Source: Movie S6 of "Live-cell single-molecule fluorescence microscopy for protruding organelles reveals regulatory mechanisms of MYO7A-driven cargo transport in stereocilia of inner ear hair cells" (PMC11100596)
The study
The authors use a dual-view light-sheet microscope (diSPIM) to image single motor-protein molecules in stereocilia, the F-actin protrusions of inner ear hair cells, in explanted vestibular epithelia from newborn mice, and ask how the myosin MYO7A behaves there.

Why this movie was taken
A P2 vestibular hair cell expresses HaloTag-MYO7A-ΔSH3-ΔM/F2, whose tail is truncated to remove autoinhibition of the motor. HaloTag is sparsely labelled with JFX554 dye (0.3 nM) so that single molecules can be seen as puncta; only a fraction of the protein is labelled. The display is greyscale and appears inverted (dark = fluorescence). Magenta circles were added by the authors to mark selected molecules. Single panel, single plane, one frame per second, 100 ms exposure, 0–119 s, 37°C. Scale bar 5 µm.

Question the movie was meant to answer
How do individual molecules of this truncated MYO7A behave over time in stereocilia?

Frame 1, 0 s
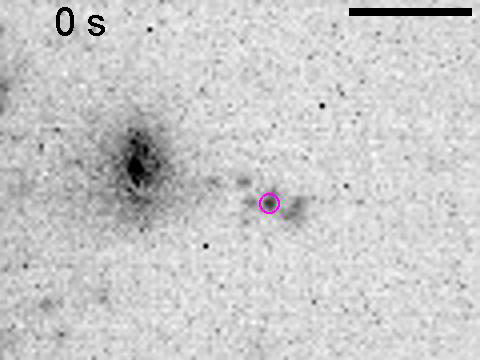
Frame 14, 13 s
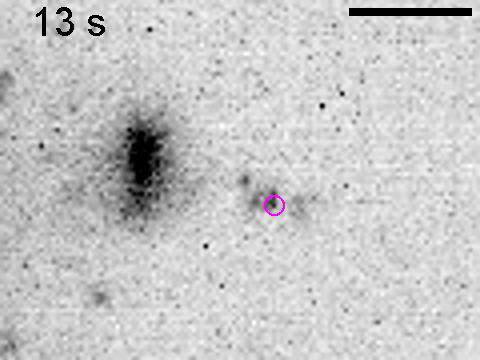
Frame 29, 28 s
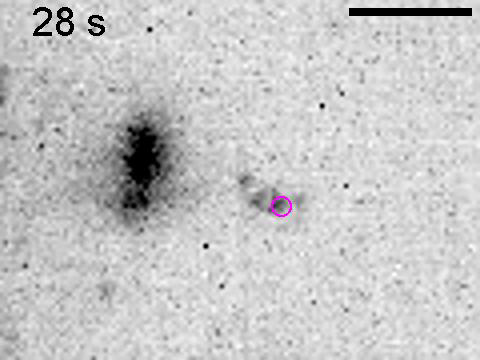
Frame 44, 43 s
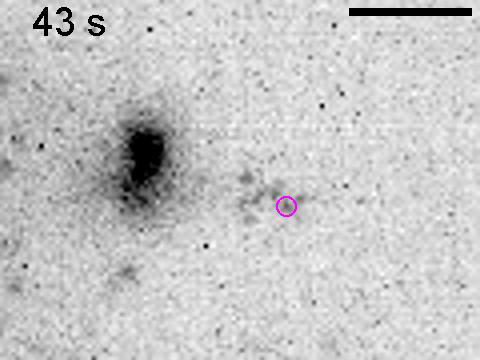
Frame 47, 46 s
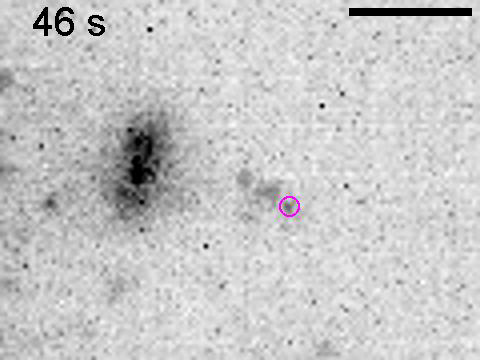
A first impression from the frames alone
A slow uneven advance ends in a long hold at a site that already had signal and stays occupied. Seen: the circled punctum moves about 1 µm away from the mass by 48–52 s, then holds within about 0.1 µm until the authors' track ends after 80 s. Signal recurs at that site, with flickering, to 119 s. A broad signal lay within about 0.2 µm of the stopping place at 0 s. Known: MYO7A is a barbed-end-directed motor found near the upper tip-link anchor, and dimerized human MYO7A moves at about 11 nm/s in vitro. Inference: the truncated motor may walk and then be captured at a preferred site such as a tip, a tip-link anchor or the end of a track, even though the SH3 and second MyTH4-FERM domains are missing. That would mean removing autoinhibition does not remove capture. Sequential occupancy by different molecules is not excluded.

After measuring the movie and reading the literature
A motor's apparent parking spot was already lit
A motor molecule creeps about 1 µm along a stereocilium and seems to park, but in this one track the parking spot was already lit at about the same brightness before it arrived, so the movie cannot show that this molecule was captured there.

MYO7A carries or anchors tip-link components in stereocilia. If a MYO7A lacking SH3 and the second MyTH4-FERM domain still parked at a particular place, anchoring would not need those domains. The deciding test, two-colour labelling with a tip or tip-link marker, cannot be run here, so capture is untested. Everything below rests on one track in one cell.

The movie is Movie S6: Fig. 3d shows the same cell and molecule. The circled spot advances 1.03 µm in 51 s, about 20 nm/s, unevenly, with a stall and a 0.31 µm backward shift at 40 s. The circle then stays within about 0.06 µm until 80 s. Drift is too small to make the advance.

At the stopping place a separate spot is present from the first frame, about 0.1 µm from the final position, resolved from the walker until about 43 s. It is wider than camera defects. Site brightness is 58.7 before, 56.4 during and 53.7 after the hold. The circled spot read 89 just before arrival, so both together should give roughly 130-148. By contrast, the stop site brightened in 12 of 14 tracks or fragments in two other movies.

One reading is that the walker bleached, blinked or left the light sheet and the circle followed the resident. The published version gives a bleaching half-life of 61 frames for this dye. Three measurements speak against this. The hold lies about 0.1 µm proximal to the resident; the fitted resident amplitude falls before arrival; and the walker dims gradually, not in one step. They favour exchange, the walker remaining while the resident is lost, though the drawn ring weakens all such fits. I put hand-off at 45% and exchange at 30%.

Comparison with other constructs is mixed. RK/AA ends in a hold of at least 20 s in 1 of 3 tracks; dimerised HMM, without a MyTH4-FERM tail, in 0 of 11 fragments, with pauses up to 19 s. That direction would suit tail-dependent retention, but the HMM tracks are short and fragmented. Pausing alone clearly does not need the tail.

The paper's kymogram already plots the climb, the flat fading line and a faint line distal to the walker. The text read discusses only directional movement. The nearest paper opened, the Nat Commun version, adds velocities and run lengths but, in passages read, no post-run dwell. MYO10 confinement at filopodial tips after directed runs is known.

What is left is a caution: a continuous kymogram line may join two molecules when the end point is already occupied.

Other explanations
1. Exchange (about 30%): the walker stops about 0.1 µm short and the resident is lost near the same time. For: positional offset, falling resident amplitude. Against: walker must dim from 89 to about 56 by chance to the resident's level, and signal is back at 296 px after 88 s.
2. Capture at a tip or tip-link anchor (about 8%). For: signal at one place for 119 s; tip accumulation of this mutant in some cells (Fig. 3b); long end holds in 1/1 track here and 1/3 RK/AA but 0/11 fragments of HMM, which has no MyTH4-FERM tail, the direction a tail-dependent capture predicts. Against: no marker; no additive brightness; HMM circles are short and fragmented, so that comparison is weak.
3. Ordinary pause or end of run (about 15%). For: RK/AA walks, pauses, walks, holds; two HMM fragments pause 16 and 19 s. Against: no HMM pause as long as the 29 s hold.
4. Drift or camera defect (under 2%): checks.

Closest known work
Nearest opened: PMC12402077 (passages), the published version. Same construct; reports processive movement rarer than in RK/AA, velocity, run length, stationary molecules, one- and two-fluorophore puncta and dye bleaching half-life of 61 frames. In passages read, no post-run dwell or capture-site analysis. Left over: only that this track's end point was already lit and did not brighten.
PMC11100596 (opened): same movie; plots walk then flat line without analysing the hold.
PMC5077179 (opened): MYO10 moves along filopodia and becomes confined to a single point at the tip; different motor and cell.
Abstract only: PMC11527427 (MYO10 crowding at filopodial tips); PMC5493754 (MYO7A MF2 with harmonin and SANS; that domain is missing here); PMC7835385 (fly myosin-7a dimers in vitro). PMC11142366: search hit only, Research Square preprint.

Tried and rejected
- Hot-pixel or fixed-pattern explanation of the site: rejected by width and position shifts.
- Whole-field drift as the cause of the advance: rejected.
- Two-Gaussian fits through the hold: resident amplitude poorly determined behind the ring; the second spot goes to zero from 45 s, which can mean loss or merging.
- Box flux falls from about 46 to 30 thousand grey levels around 40-55 s, similar to one spot, but the box includes neighbours and ring-filled pixels. No single-fluorophore calibration was made.
- Media-3 (actin), media-6 (HMM without dimeriser) and media-9 were viewed, not scored.
- HMM track linking is fragmented and holds may end with the circle.

